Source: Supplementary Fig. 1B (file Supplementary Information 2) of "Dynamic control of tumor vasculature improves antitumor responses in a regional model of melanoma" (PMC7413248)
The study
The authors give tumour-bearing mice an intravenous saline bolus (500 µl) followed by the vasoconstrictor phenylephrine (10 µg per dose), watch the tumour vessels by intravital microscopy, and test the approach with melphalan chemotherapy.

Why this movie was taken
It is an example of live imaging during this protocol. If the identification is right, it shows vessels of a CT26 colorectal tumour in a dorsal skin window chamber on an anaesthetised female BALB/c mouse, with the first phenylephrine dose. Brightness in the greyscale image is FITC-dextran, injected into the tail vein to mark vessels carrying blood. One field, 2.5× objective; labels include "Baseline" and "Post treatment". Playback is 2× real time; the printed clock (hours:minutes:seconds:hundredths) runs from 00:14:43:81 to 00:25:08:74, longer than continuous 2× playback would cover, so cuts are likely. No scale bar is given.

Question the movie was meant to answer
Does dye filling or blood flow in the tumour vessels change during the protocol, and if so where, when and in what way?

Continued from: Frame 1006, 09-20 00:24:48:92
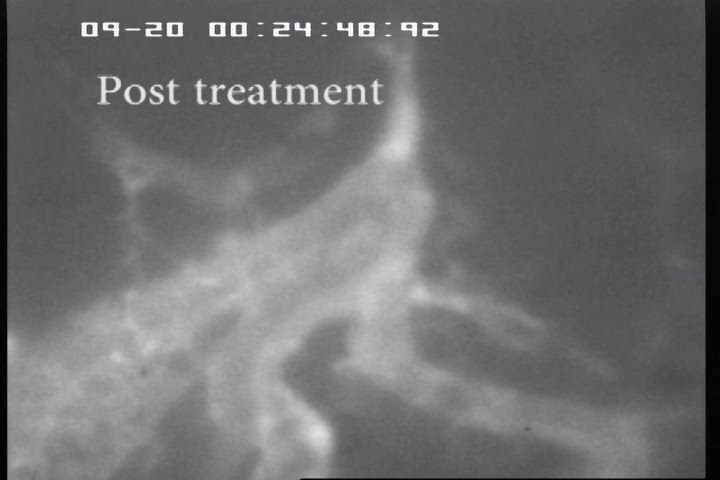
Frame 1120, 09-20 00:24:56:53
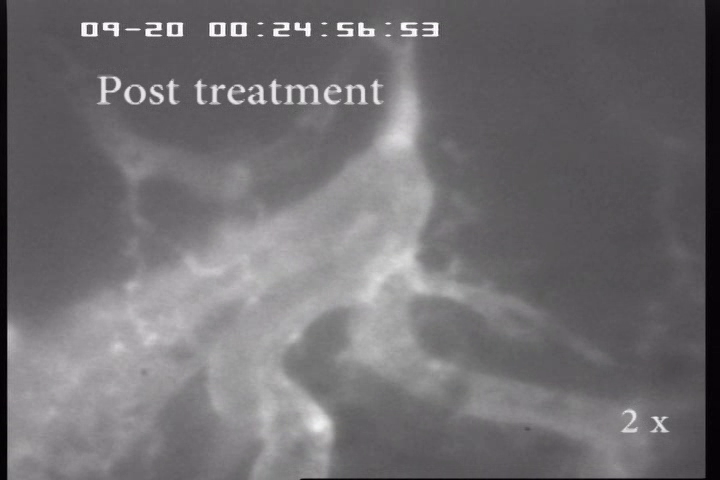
The curved vessel flows forward again, and fast. Streaks of labelled blood run up it at about one vessel width per second, roughly nine times its bolus pace and opposite to the reversal seen under phenylephrine. They sweep along the chamber's outer wall, turn at the top below the tapering tip and leave toward the strip. The winding vessel has slowed to about 0.4 widths per second, less than half its phenylephrine pace and only a little above baseline. The two vessels have thus exchanged dominance: once the winding vessel stops pressurising the confluence, or the curved vessel's own feed recovers, the curved vessel can empty through it. Relaxing host arterioles or residual volume loading could supply the drive; neither is seen. The chamber's smoother label follows from this faster flow.

Several thin vessels become crisper together over these 7.6 s, while the node across the strip softens, so a focus shift is likelier than continued recruitment. The strip's coarse mottling keeps its place while blood streams nearby, so it is probably superficial capillaries rather than red cells.

The bright rim between chamber and winding vessel returns, sharpening into a broad arch, as an overlapping wall or a plasma layer there could make it. Main calibres hold.

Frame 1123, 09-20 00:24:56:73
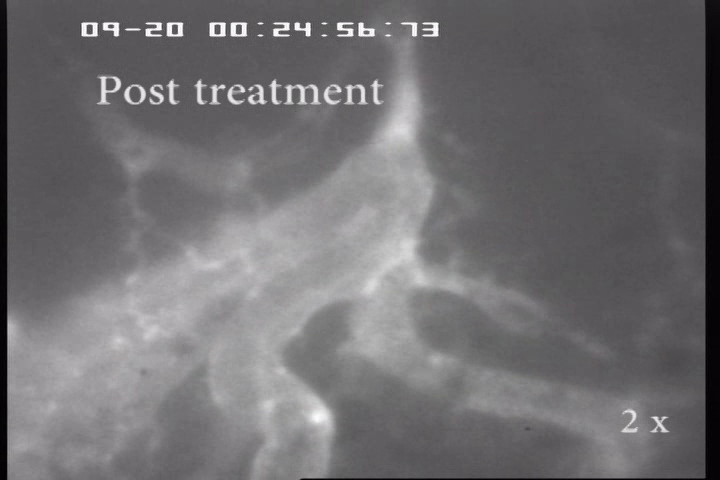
The tumour vessels gain or lose no visible filling over these 0.2 s; the skin carrying them moves slightly. The tapering tip, arched rim, side branch and bright spot at the curved vessel's lower bend all shift the same way, by about a tenth of a main vessel's width, while the dark specks probably lying on the optics stay put. The vessels therefore moved relative to the camera, probably with a breath, though a stage shift would look the same.

Allowing for that, the FITC-dextran arch persists and the short streak inside the chamber keeps its place, compatible with a slow plasma layer or a fixed overlying structure. The thread across the strip fades a little, but it was just as sharp only 0.2 s ago, so motion blur or focus explains this better than lost perfusion. Main calibres hold, and the finer network stays labelled; 0.2 s cannot show whether its blood is flowing.

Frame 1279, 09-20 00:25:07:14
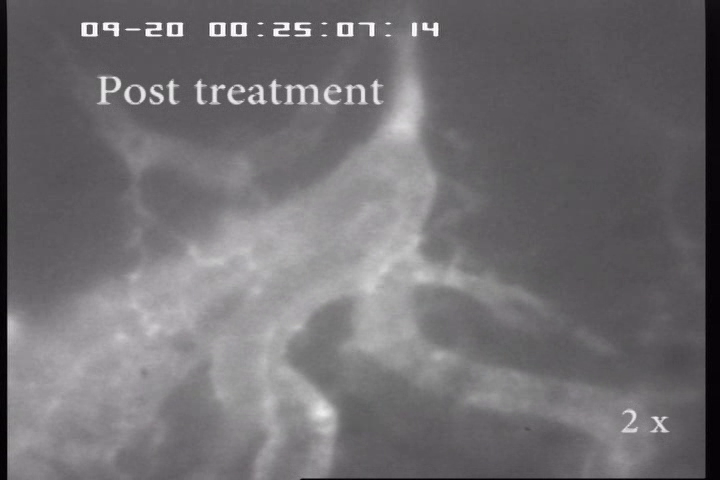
The restored flow is sustained over these 10 s. Blood still runs up the curved vessel at close to one vessel width per second, turns at the top of the chamber and leaves toward the strip, while the winding vessel keeps bringing blood at about 0.4 widths per second. No vessel is clearly recruited or lost.

The short FITC-dextran streak in the chamber stretches into a thinner, hooked line by about 5 s, then fades. It lies where blood turns from one limb of the chamber to the other, so a slow plasma-rich zone inside the turn is plausible, although refocusing could contribute. The arched rim breaks into fine beads, as it did during phenylephrine, which suggests plasma and red cells passing a fixed wall.

By the end, the curved vessel shows label along both walls and a darker core. Red cells concentrated in midstream beside a plasma layer would look like this, and in other microvessels that arrangement accompanies brisk flow, which is what this vessel now has. The bright spot at its bend persists, perhaps a slow pocket outside the main stream.

Breaths come about every 2 s, slower than at baseline, through deeper anaesthesia or a reflex to raised pressure. Side branch and network stay labelled, and main calibres hold.

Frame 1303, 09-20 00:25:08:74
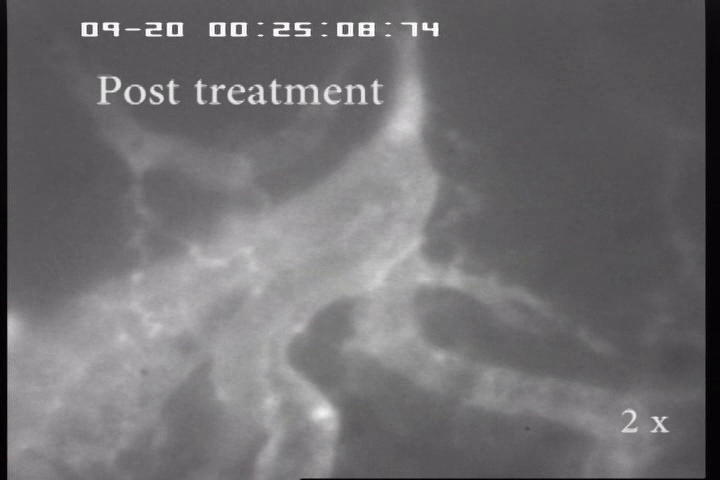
The tumour network stays perfused to the end of the movie, and these last 1.6 s bring no recruitment or loss. The curved vessel still streams into the chamber at about one vessel width per second, and the winding vessel at about 0.4. The beaded FITC-dextran rim narrows into a smoother line over roughly the first second and largely holds, as plasma and red cells shifting beside a fixed wall or overlapping edge would make it, though slight refocusing could contribute. A faint streak persists in the chamber where the hooked line faded, so a slow pocket or overlying structure remains possible.

The side branch and the network across the strip stay labelled, and main calibres hold. Compared with baseline, more vessels carry visible dye, and the curved vessel, dark at the start, is now the fastest of the main vessels that can be followed. It reached that state by way of slow inflow during the bolus, then stasis and reversal under phenylephrine. Better perfusion after treatment fits, but the improvement came in an unseen gap, and drug, volume and time cannot be separated.

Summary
The host's skin circulation feeds these CT26 tumour vessels, so their flow depends on driving pressure against local resistance. Blood can be followed as drifting bright and dark patches, probably plasma among red cells. At baseline (00:14:43–00:15:03) it ran along the winding vessel toward the meeting place at about 0.3 vessel widths per second and away along the strip, while the curved vessel stayed dark. During the bolus view (00:18:38–00:18:58) the winding vessel ran at about 0.5 widths per second, and the curved vessel, now labelled, crept toward the meeting place at about 0.1. Under phenylephrine (from 00:20:29) the winding vessel ran at about one width per second; the curved vessel slowed, stopped near 00:20:38, then flowed backward, very slowly except for a brief push during a body movement. After treatment (from 00:24:48) it ran forward again at about one width per second, while the winding vessel fell to about 0.4.

The simplest reading is competition at a shared outlet: the winding vessel's greater delivery raised pressure at the confluence and held back, then reversed, the curved vessel. Phenylephrine may have raised arterial pressure, constricted the curved vessel's feeder, or both; neither was seen. Main calibres held within about 15%. Breaths slowed from about every 1.2 s to about every 2 s, through deeper anaesthesia or a reflex.

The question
Yes: both filling and flow change. Dye filling increases in the curved vessel, strip and winding vessel between 00:15:03 and 00:18:38, in the chamber between 00:18:58 and 00:20:29, and in a fine network between 00:20:48 and 00:24:48. Flow changes by vessel and phase: the winding vessel speeds up in the bolus and phenylephrine views, then slows; the curved vessel goes from slow inflow to stasis, reversal and then fast inflow.

The reversal is seen as it happens, but most other changes fall in unseen gaps. Slow filling was already under way at baseline, and there is no untreated control, so saline, drug, continued dye arrival, extra dye and time cannot be separated. With no scale bar, speeds are relative. Flow in the fine vessels was not resolved, and tissue brightness also rose after treatment, so brightness alone overstates the gain.

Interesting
1. Phenylephrine was followed by stasis and reversal in one vessel while its neighbour ran faster. I am confident of the sequence, less so of the cause. The authors' companion B16 movie is labelled with flow, then stasis, then reverse flow across two phenylephrine doses, so this may be a common response. In rat tumours given angiotensin II, small tumours lost red-cell flux and large ones gained it [PMC2363484]. Recording arterial pressure and the feeding arterioles together would test competition against constriction.

2. The chamber works as a hairpin: blood goes up the curved side, turns at the top and leaves by the strip, with a dark lane between opposed streams. During the reversal, blood left by the strip, curved vessel and tip at once, so the winding vessel probably joins there. Confidence is moderate, because overlap hides the junction; confocal stacks would settle it.

3. The curved vessel ended about nine times faster than during the bolus, so a drug given after the pressor might reach it better than one given at its peak, when flow there was stopped or reversed. Confidence is low from one field. Timed injections of fluorescent drug, with a saline-only control, would show whether melphalan-sized molecules benefit, and whether the brighter tissue after treatment is leak or haze.

